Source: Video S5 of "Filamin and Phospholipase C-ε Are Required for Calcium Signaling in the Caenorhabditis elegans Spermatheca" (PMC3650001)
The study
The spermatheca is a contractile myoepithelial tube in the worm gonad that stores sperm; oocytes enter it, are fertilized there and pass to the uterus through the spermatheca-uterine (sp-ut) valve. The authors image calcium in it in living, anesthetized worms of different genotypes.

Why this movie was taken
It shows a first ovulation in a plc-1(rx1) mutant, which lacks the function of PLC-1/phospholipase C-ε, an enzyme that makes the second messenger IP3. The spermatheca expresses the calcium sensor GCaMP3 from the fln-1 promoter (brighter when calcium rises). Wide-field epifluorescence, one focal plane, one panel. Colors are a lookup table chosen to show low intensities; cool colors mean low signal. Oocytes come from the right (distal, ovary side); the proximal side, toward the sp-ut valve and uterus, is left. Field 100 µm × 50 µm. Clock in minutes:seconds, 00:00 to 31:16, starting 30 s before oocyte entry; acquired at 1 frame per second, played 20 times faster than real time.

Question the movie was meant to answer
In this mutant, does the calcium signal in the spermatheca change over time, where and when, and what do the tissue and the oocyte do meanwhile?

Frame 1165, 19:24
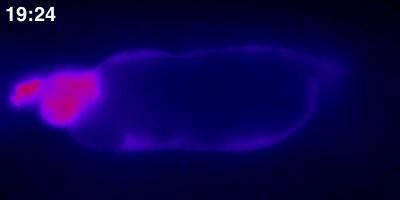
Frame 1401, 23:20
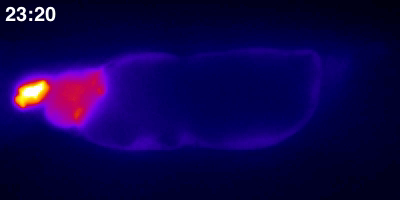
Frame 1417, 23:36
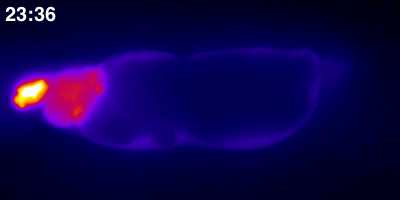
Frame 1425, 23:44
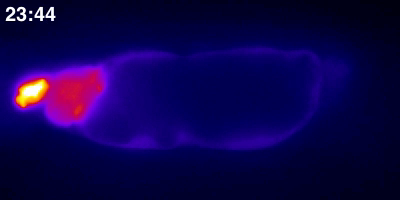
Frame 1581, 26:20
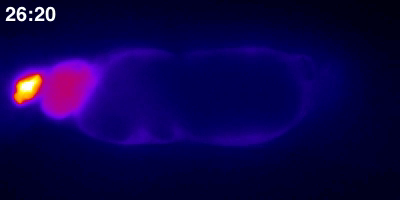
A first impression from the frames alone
Late, sustained reactivation of the valve compartment without PLC-1, lasting at least 12 minutes. Seen: after about ten minutes at or near its low level, the compartment brightens from about 19:08, reaches the display ceiling by 19:44 and is still bright at 31:16. The lobes barely change at the jump, brighten mainly from 22:00 to 23:20, and have cleared by 26:20. Refocusing should brighten both regions, so it fits poorly. Inference: another IP3 or calcium source can restart this region about 18.5 minutes after oocyte entry. The state looks closer to a switched-on plateau than to a brief transient. It may reflect failed clearance, a response to prolonged retention, or a tonic signal holding the exit shut. The background predicts loss of signal, not a late spontaneous one.

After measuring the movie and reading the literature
Worm exit valve relights late without PLC-1
In one filmed mutant worm lacking the enzyme PLC-1, the small compartment at the exit of the sperm-storing tube glowed when the egg entered, went dim for about ten minutes, then lit up again about 19 minutes after entry and faded only slowly.

Tests that would decide this could not be run: there is no calcium-insensitive marker in this worm, no unclipped data and no second plc-1 movie. What follows is 1 event in 1 plc-1(rx1) movie, one of five animals the paper reports.

An oocyte entering the spermatheca normally triggers one calcium pulse in the exit valve, then oscillations in the bag. The source paper says that plc-1 animals lack both. In this movie the small proximal compartment, probably the valve core by position, lights abruptly at 92-96 s, stays bright to nearly 5 min and dims. It sits at about 67-77 display units from 10:40 to 19:04, climbs from about 19:16, then jumps from 114 to 248 between 19:36 and 19:48 while the lobes stay at 79-80. White pixels fall from 173 to none by about 30:00; the core is still 211 at 30:40. The event is real, but "plateau" overstates it: the flat top is partly the display ceiling.

Outline sharpness, distal signal and background show no step at the jump. Against my reading, a one-frame shift occurs at 19:32, nearby haze rises with the core, and the lobe edge softens slowly beforehand. The shift reverses while the core keeps rising. A calcium rise remains the best reading, at about 65%.

None of 5 other movies shows a dim core relighting, but none is a plc-1 single mutant. The fln-1; plc-1 double, in one movie and one kymogram, shows no late core rise, which counts weakly against a general effect of losing PLC-1. The paper's plc-1 kymogram, Fig 4B', contains a matching line restarting near 1195 s. Its distal events and missing lobe burst suggest a second worm; the close core timing leaves doubt. The paper plots this without comment.

A 2020 study (PMC7444582) states that PLC-1 is not expressed in the valve and that losing GSA-1 or PKA leaves valve calcium sustained. A PLC-1-independent valve signal is therefore ordinary. What is left is the delay of about 19 min and the sharp restart. "Another source can restart this region" fits; its identity, the role of retention and "holding the exit shut" are untested.

Haze flashes on the uterine side become strong at 18:32 and recur every 16-28 s until about 22:30. They may mark uterine activity, movement or imaging stress; no cause is shown.

Decisive: unsaturated traces from all five plc-1 recordings, a calcium-insensitive valve marker, and wild-type valves kept occupied for 20 min.

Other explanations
1. Imaging stress or decline of an anesthetized worm after 19 min of illumination (15%). For: late, sustained, with new haze flashes nearby. Against: no similar late core rise in S4 or S6, each about 33 min, but these have abnormal valves, so weak.
2. Compaction or out-of-plane movement thickening the core (12%). For: GFP movie S2 shows compact regions look brighter; a 2.4 px shift occurs at 19:32. Against: the shift is reversed by 19:36 while the core keeps rising and stays bright; S2's proximal signal falls steadily (81 to 24) with no jump. S2 was filmed only 12 min and its valve opens, so it is not a matched control.
3. Refocus, gain or display change (3%). Against: body, distal wall, background and lobes show no step.
4. Other, including spillover from the haze-flashing tissue (5%). Spillover does not explain a core clipped between flashes; mechanical or electrical triggering by that tissue is compatible with the main explanation and cannot be tested.
Residual PLC-1 activity is unlikely: PMC7444582 treats rx1 as a null.

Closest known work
Nearest: PMC7444582 (GSA-1/PKA 2020, opened): same tissue and GCaMP3; sustained high sp-ut valve calcium after loss of GSA-1 or KIN-1, elevated or prolonged after gpb-1/gpb-2 RNAi; PLC-1 stated not to be expressed in the valve; bag calcium at baseline in plc-1 nulls. What is left as new: a valve that lights, dims for about ten minutes and relights about 19 min after entry in plc-1. Its supplementary plc-1 traces and kymograms (S3H, S8) were not seen and could show it.
PMC3650001 (source, opened): same genotype and sensor; a late line is visible in Fig 4B' but not discussed.
PMC7340503 (PIEZO 2020, opened in part): valve calcium rises on entry in wild type and falls after exit; no late relighting in the passages read.
PMC6473838 (review, opened in part): valve anatomy, sujc core pushed out at the first ovulation; no late calcium in the passages read.
PMC12645292 (GOA-1): abstract opening only, not opened.

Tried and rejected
Focus or display change: rejected, body gradient and distal signal flat at the jump. Optical spillover from haze flashes: rejected as the main cause. Fig 4B' being the movie's own recording: tested by comparing kymograms and event times, probably not, unsettled. Late core rise in S4 and S6: none found, weak because their valves are loose and the region includes the embryo edge. S7: a bright round proximal spot from 2:00 to about 15:00, identity uncertain, bright early rather than relit, not counted. Not possible here: unclipped ratio, valve-width measurement against calcium, other plc-1 animals.

